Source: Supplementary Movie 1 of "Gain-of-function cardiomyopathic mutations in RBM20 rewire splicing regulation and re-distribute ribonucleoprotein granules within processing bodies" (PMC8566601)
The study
The authors edit human induced pluripotent stem cells (iPSCs) from a healthy male donor (line WTC11) to carry an RBM20 mutation linked to dilated cardiomyopathy (R636S, on one or both alleles) or to lack RBM20. They differentiate the cells into cardiomyocytes and compare their electrical activity, contraction, RNA binding and splicing with those of unedited cells.

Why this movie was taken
It illustrates the multi-electrode array (MEA) assay, which records field potentials from cells plated directly on electrodes. Only wild-type (unedited) cardiomyocytes are shown, in a single brightfield view with no fluorescent marker. The black structures are electrodes. Magnification 20x; 19.9 frames per second, played in real time; length 10 s. No scale bar or clock is printed. In the paper's MEA assay, 100,000 cells are plated per Matrigel-coated well and recorded at 37 °C about two weeks later (day 35 of differentiation); whether this movie was taken at that same point is not stated.

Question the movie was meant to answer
How do wild-type iPSC-derived cardiomyocytes behave when cultured on the electrode plate?

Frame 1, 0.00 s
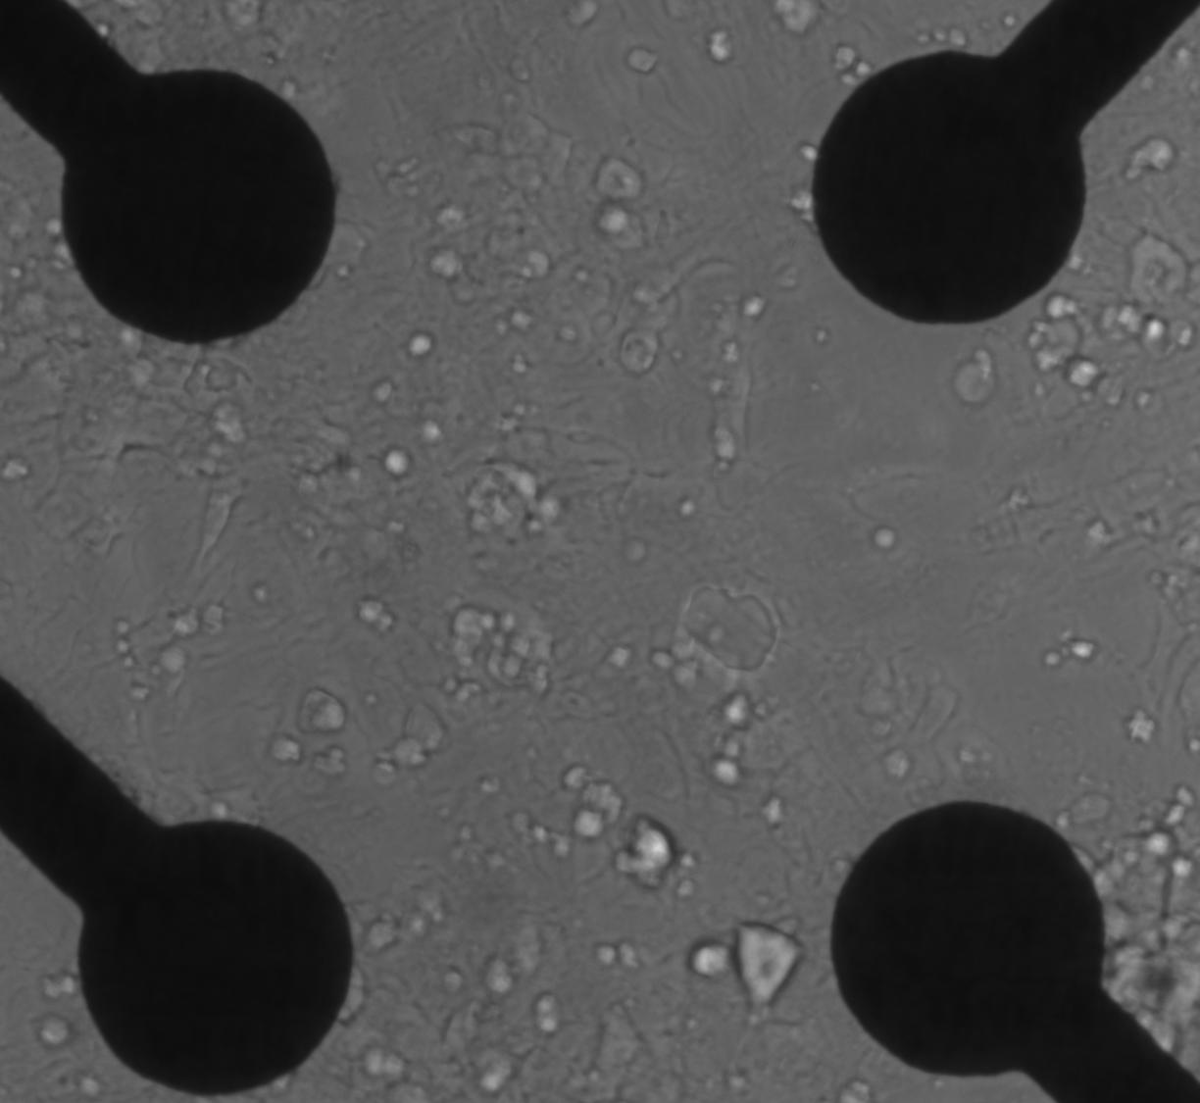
Wild-type iPSC-derived cardiomyocytes form a thin, nearly continuous sheet over the plate and around four electrodes, with cell borders so faint in brightfield that the cells must be spread flat and closely apposed. Cardiomyocytes of this kind usually fire without a stimulus, because they are immature, with little of the inward-rectifier current that holds adult ventricular cells at rest. Each action potential opens L-type calcium channels, the calcium that enters releases more through ryanodine receptors, and calcium bound to troponin lets myosin pull on actin. Gap junctions pass the depolarization between neighbours, so a coupled sheet can beat as one; the electrodes sense the extracellular currents as field potentials. RBM20 matters here because it splices transcripts for both titin and calcium-handling proteins such as CaMKIIδ and RyR2, so unedited cells provide the reference for rhythm and contraction.

At this moment the sheet is attached and largely intact. The rounded, refractile bodies scattered over it are probably dead or loosely attached cells left from plating, and the scalloped outline near the centre may be a small gap in the layer or a very flat cell. A thicker cell cluster lies beside one electrode lead. One still frame cannot show whether the cells are contracting or relaxed.

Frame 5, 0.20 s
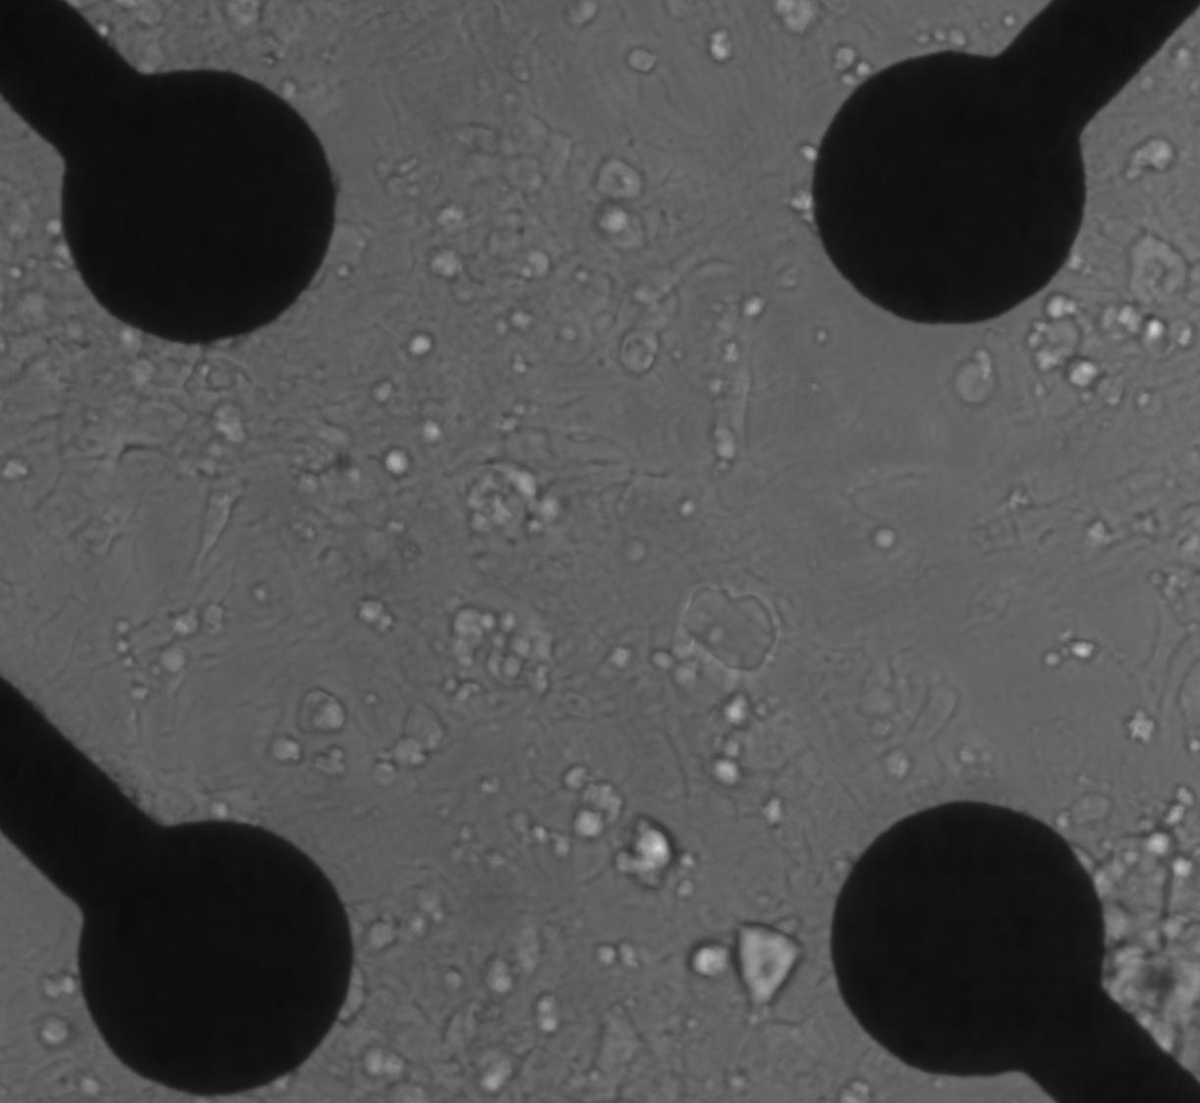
The sheet stays mechanically quiet over these 0.2 s. The flat cells, the attached bodies and the scalloped outline near the centre hold their places relative to the fixed electrodes, with no shortening that builds from frame to frame. A twitch in iPSC-derived cardiomyocytes usually takes a few tenths of a second, so a contraction under way here should have displaced some of these landmarks.

The simplest reading is that the cells are relaxed between beats. In that state SERCA and the sodium-calcium exchanger would be keeping cytosolic calcium low, leaving few myosin heads bound to actin, while pacemaker currents probably bring the membrane slowly back toward threshold. The interval is too short to tell such a pause from a sheet that is not beating, or from contractions too small to see in cells held flat by their adhesion to the plate. Brightfield cannot show the membrane voltage or calcium that would settle this.

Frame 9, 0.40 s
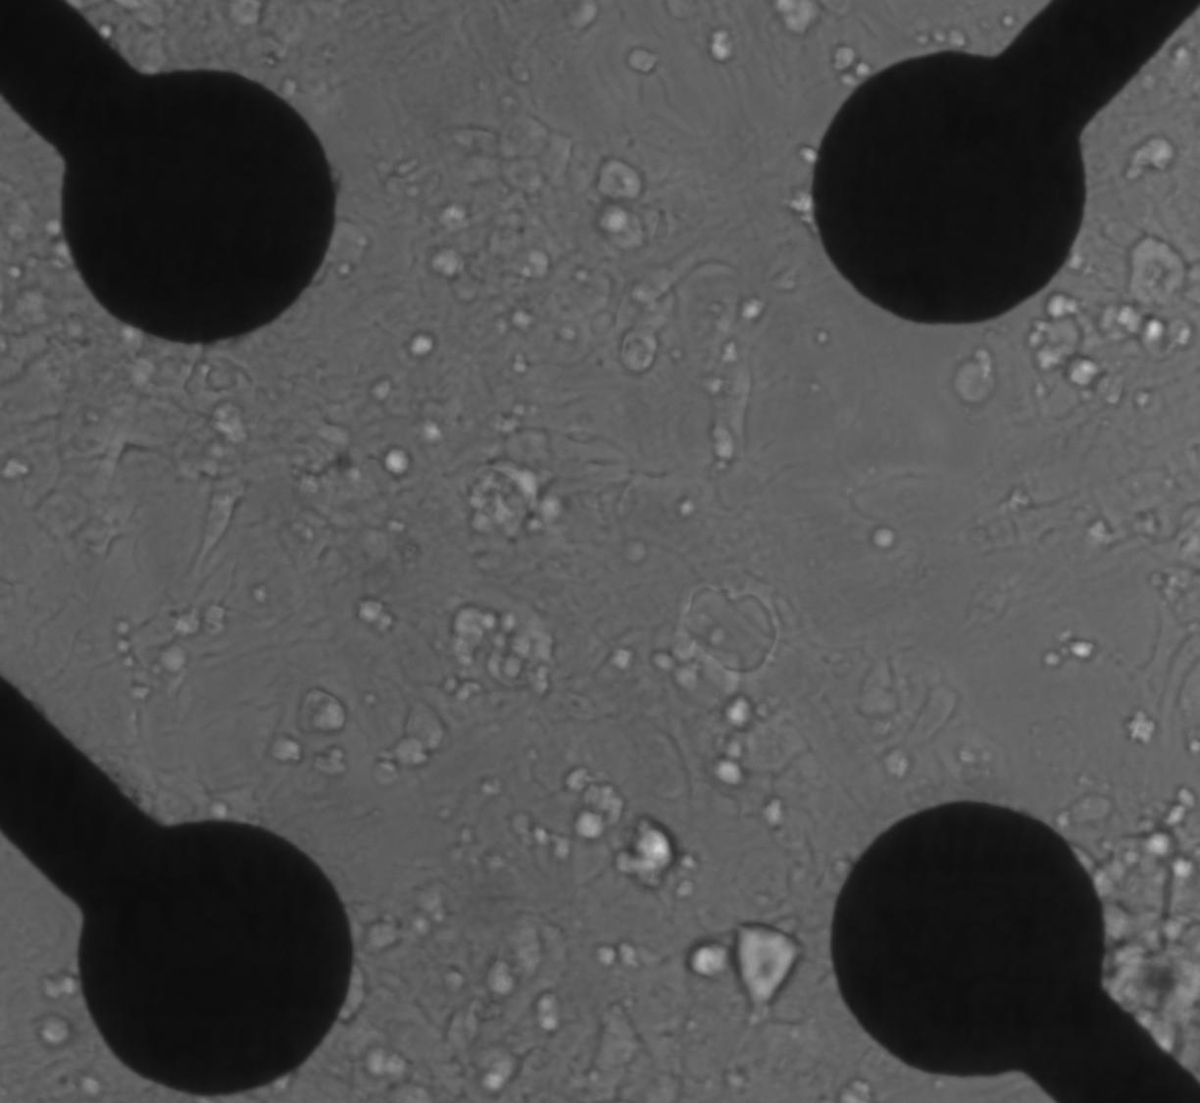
The sheet begins a contraction in the last 0.05 to 0.1 s of this interval, so the quiet before it now looks like a pause between beats. After staying still until about 0.30 s, the bodies beside and below the scalloped outline are pulled toward the electrode beside the triangular cell. The triangular cell itself, and bodies between the right-hand electrodes, shift slightly the opposite way, toward the centre. The electrodes stay put and equally sharp, so these converging movements come from the tissue rather than drift. Faint cell outlines sharpen in several places, as expected if shortening cells thicken and bend light differently.

Underneath, an action potential has probably already crossed this area, since calcium release and crossbridge formation lag the upstroke by tens of milliseconds. Movement appears across the field within about one frame, which fits gap-junction coupling. In similar sheets conduction runs near 0.2 m/s (PMC7511828), so a wave would cross this small field in a few milliseconds, too fast to follow here. Displacement is small, presumably because adhesion to the plate resists shortening and neighbours pull against each other. Bodies riding on the sheet may move passively, so their movement does not show that they contract.

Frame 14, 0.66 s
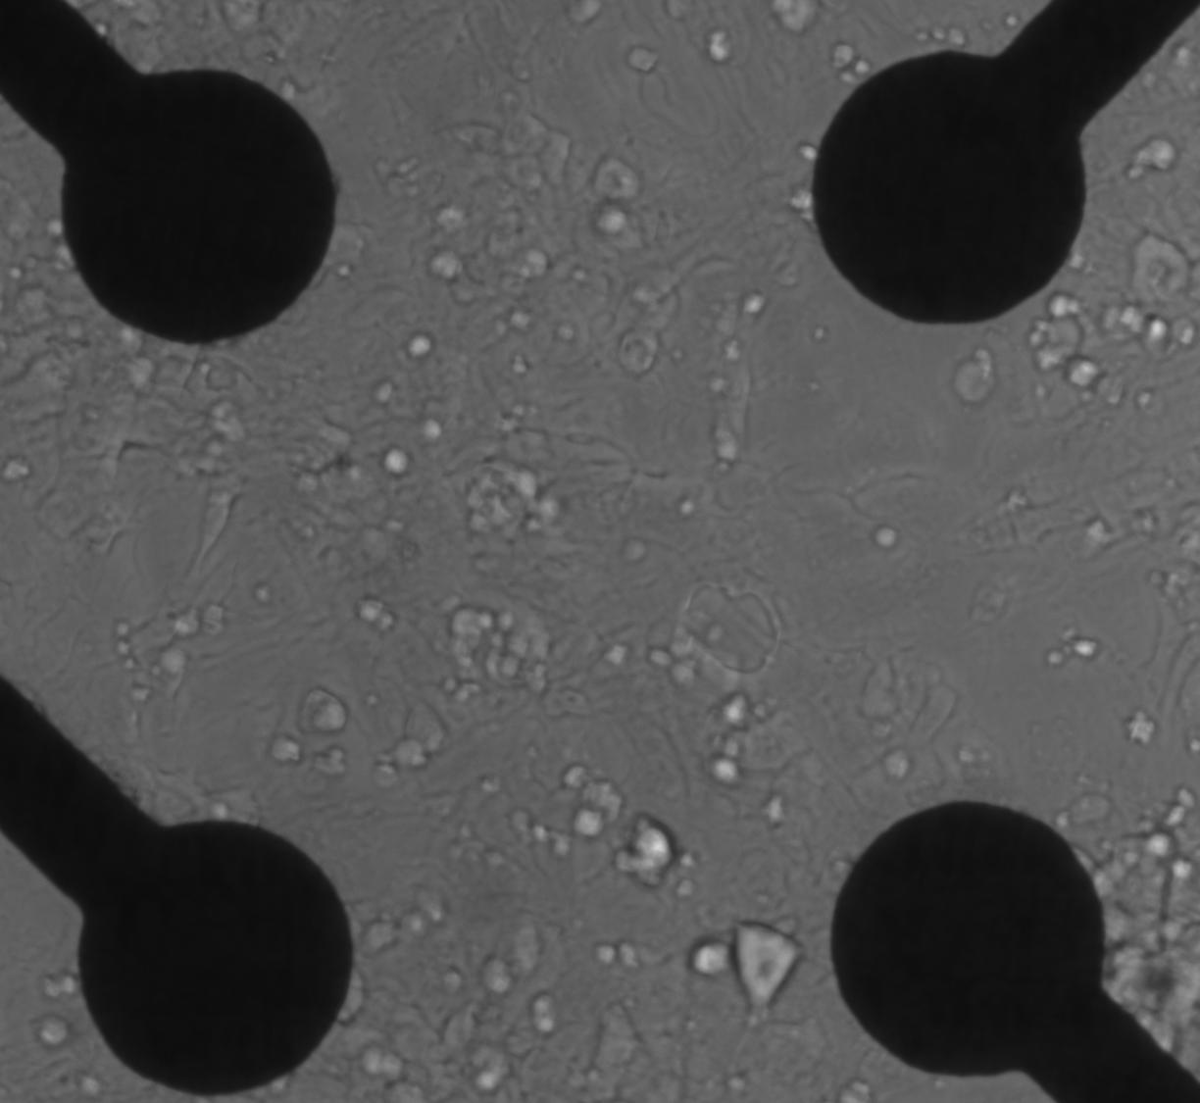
The contraction builds in two steps and peaks at about 0.56 to 0.61 s, confirming that the movement starting before 0.40 s was a beat. Bodies beside the scalloped outline first lie displaced toward the electrode beside the triangular cell. From 0.45 s they reverse and are carried toward the granular cluster, which is itself pulled the same way. The triangular cell moves with them by a comparable amount, so it is not firmly anchored. Cells near the left-hand electrodes move oppositely, so the tissue converges on a zone between those electrodes and the granular cluster.

The reversal suggests that different cells develop tension at different times or rates, the later and stronger ones overriding the first pull. In similar sheets, one electrical wave triggers contraction from several sites (PMC7511828). The slow build of about 0.25 s probably reflects gradual calcium release in cells with sparse T-tubules, though brightfield shows only the mechanical result.

The scalloped outline narrows slightly at first, then widens by about 2% as its side facing the cluster is pulled away, so this patch is stretched by its neighbours. By 0.66 s relaxation has begun in the centre, while some bodies between the right-hand electrodes are only now furthest displaced, away from the centre. The sheet therefore does not shorten toward one point.

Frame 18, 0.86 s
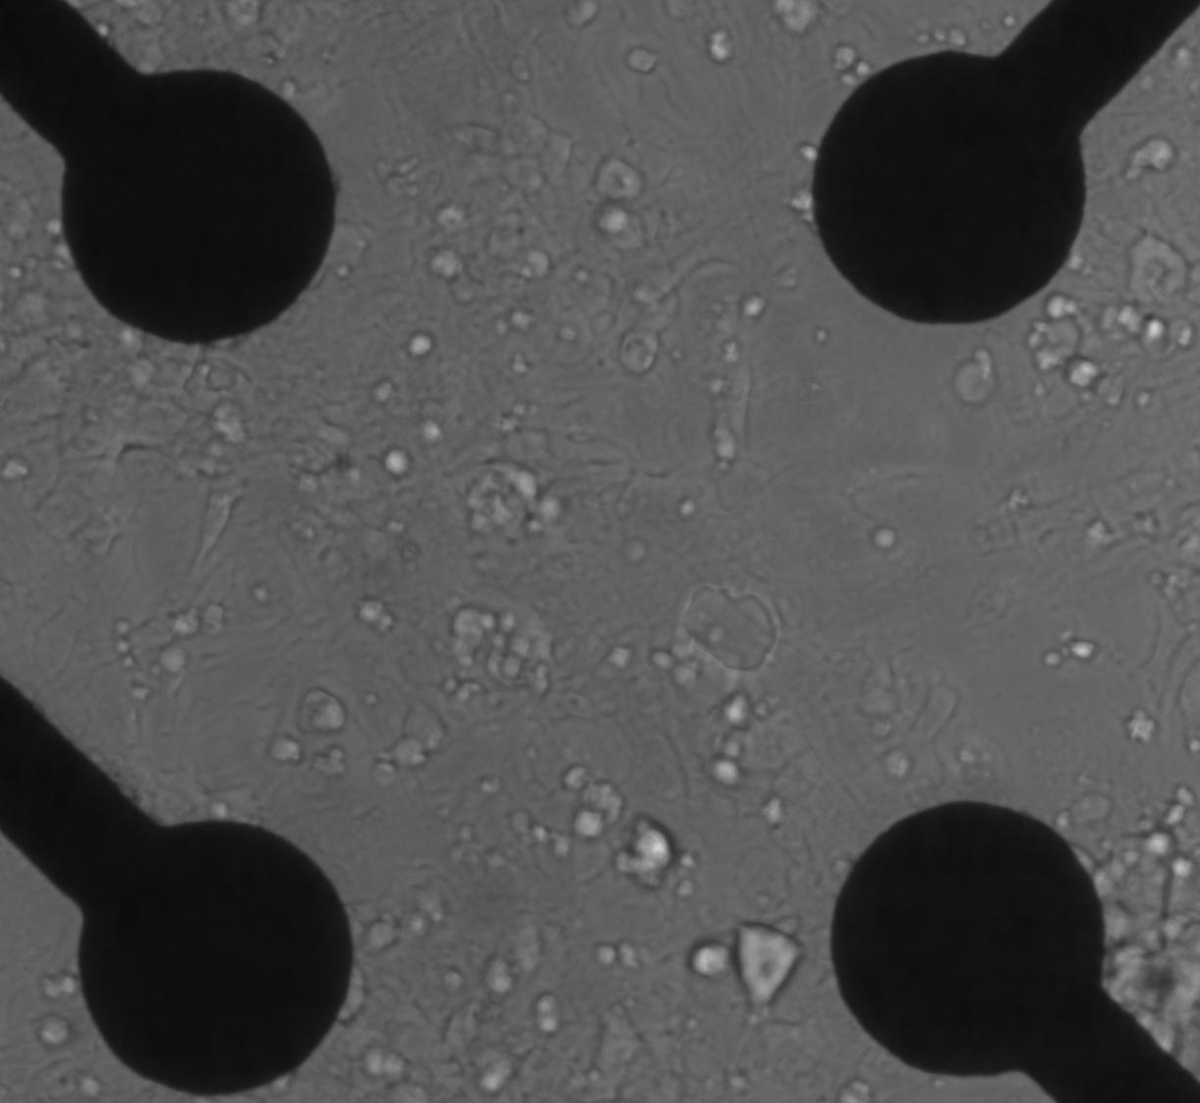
The sheet finishes relaxing: the landmarks displaced by the beat move back to rest. Bodies beside the scalloped outline slide back from the granular cluster, the triangular cell returns toward its electrode, and bodies between the right-hand electrodes slide back toward the centre, each reversing its displacement. The recoil is under way at 0.66 s and nearly complete by 0.81 s, while thin cell borders across the centre fade as the cells presumably flatten again. From onset to this point, the mechanical event lasts roughly 0.45 s, and the recoil, about 0.2 s, is quicker than the shortening.

Underneath, potassium currents such as hERG-carried IKr have probably begun to repolarize the membrane, closing L-type channels. SERCA and the sodium-calcium exchanger lower cytosolic calcium, troponin releases it, and crossbridges detach. In similar sheets a fast phase of relaxation has been attributed to SERCA and a slower one to the exchanger (PMC7511828). Restoring force probably comes from stretched neighbours, adhesions and titin, whose stiffness depends partly on RBM20 splicing. The opposing return movements support tissue recoil rather than drift, but motion this small cannot separate active cells from passively stretched ones.

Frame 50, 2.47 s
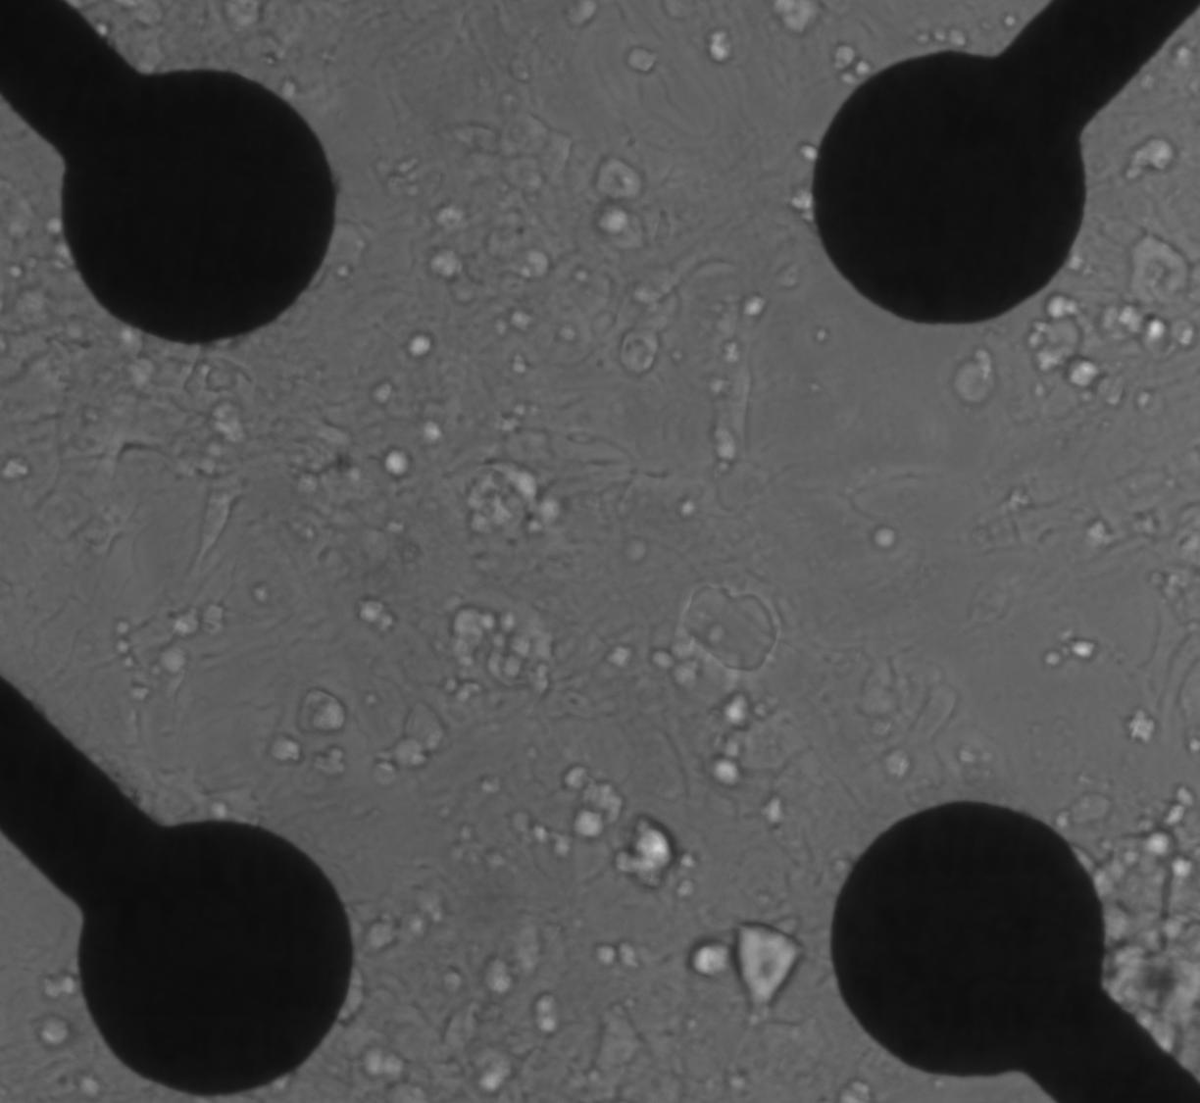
The sheet contracts twice more without visible external triggering, which shows spontaneous, repeated beating. One beat starts at about 1.2 s, peaks near 1.45 s and has recoiled by 1.67 s. After about 0.35 s of stillness the next begins just after 2.02 s, peaks near 2.3 s and has mostly recoiled by 2.47 s. Both repeat the first beat's pattern: bodies beside the scalloped outline go briefly toward the electrode beside the triangular cell, then further the other way, toward the granular cluster, as faint borders sharpen.

The same two-step pull each time suggests that the same contractile cells and adhesions set the mechanics. Landmarks return to their resting positions between beats, with no sign of detachment or lasting contracture. During the pause, calcium removal probably kept crossbridge activity low while If, sodium-calcium exchange and weak IK1 let the membrane drift toward threshold.

The three onsets so far are each about 0.86 s apart, or roughly 70 beats per minute. A beating cell outside this view could also pace the area through gap junctions.

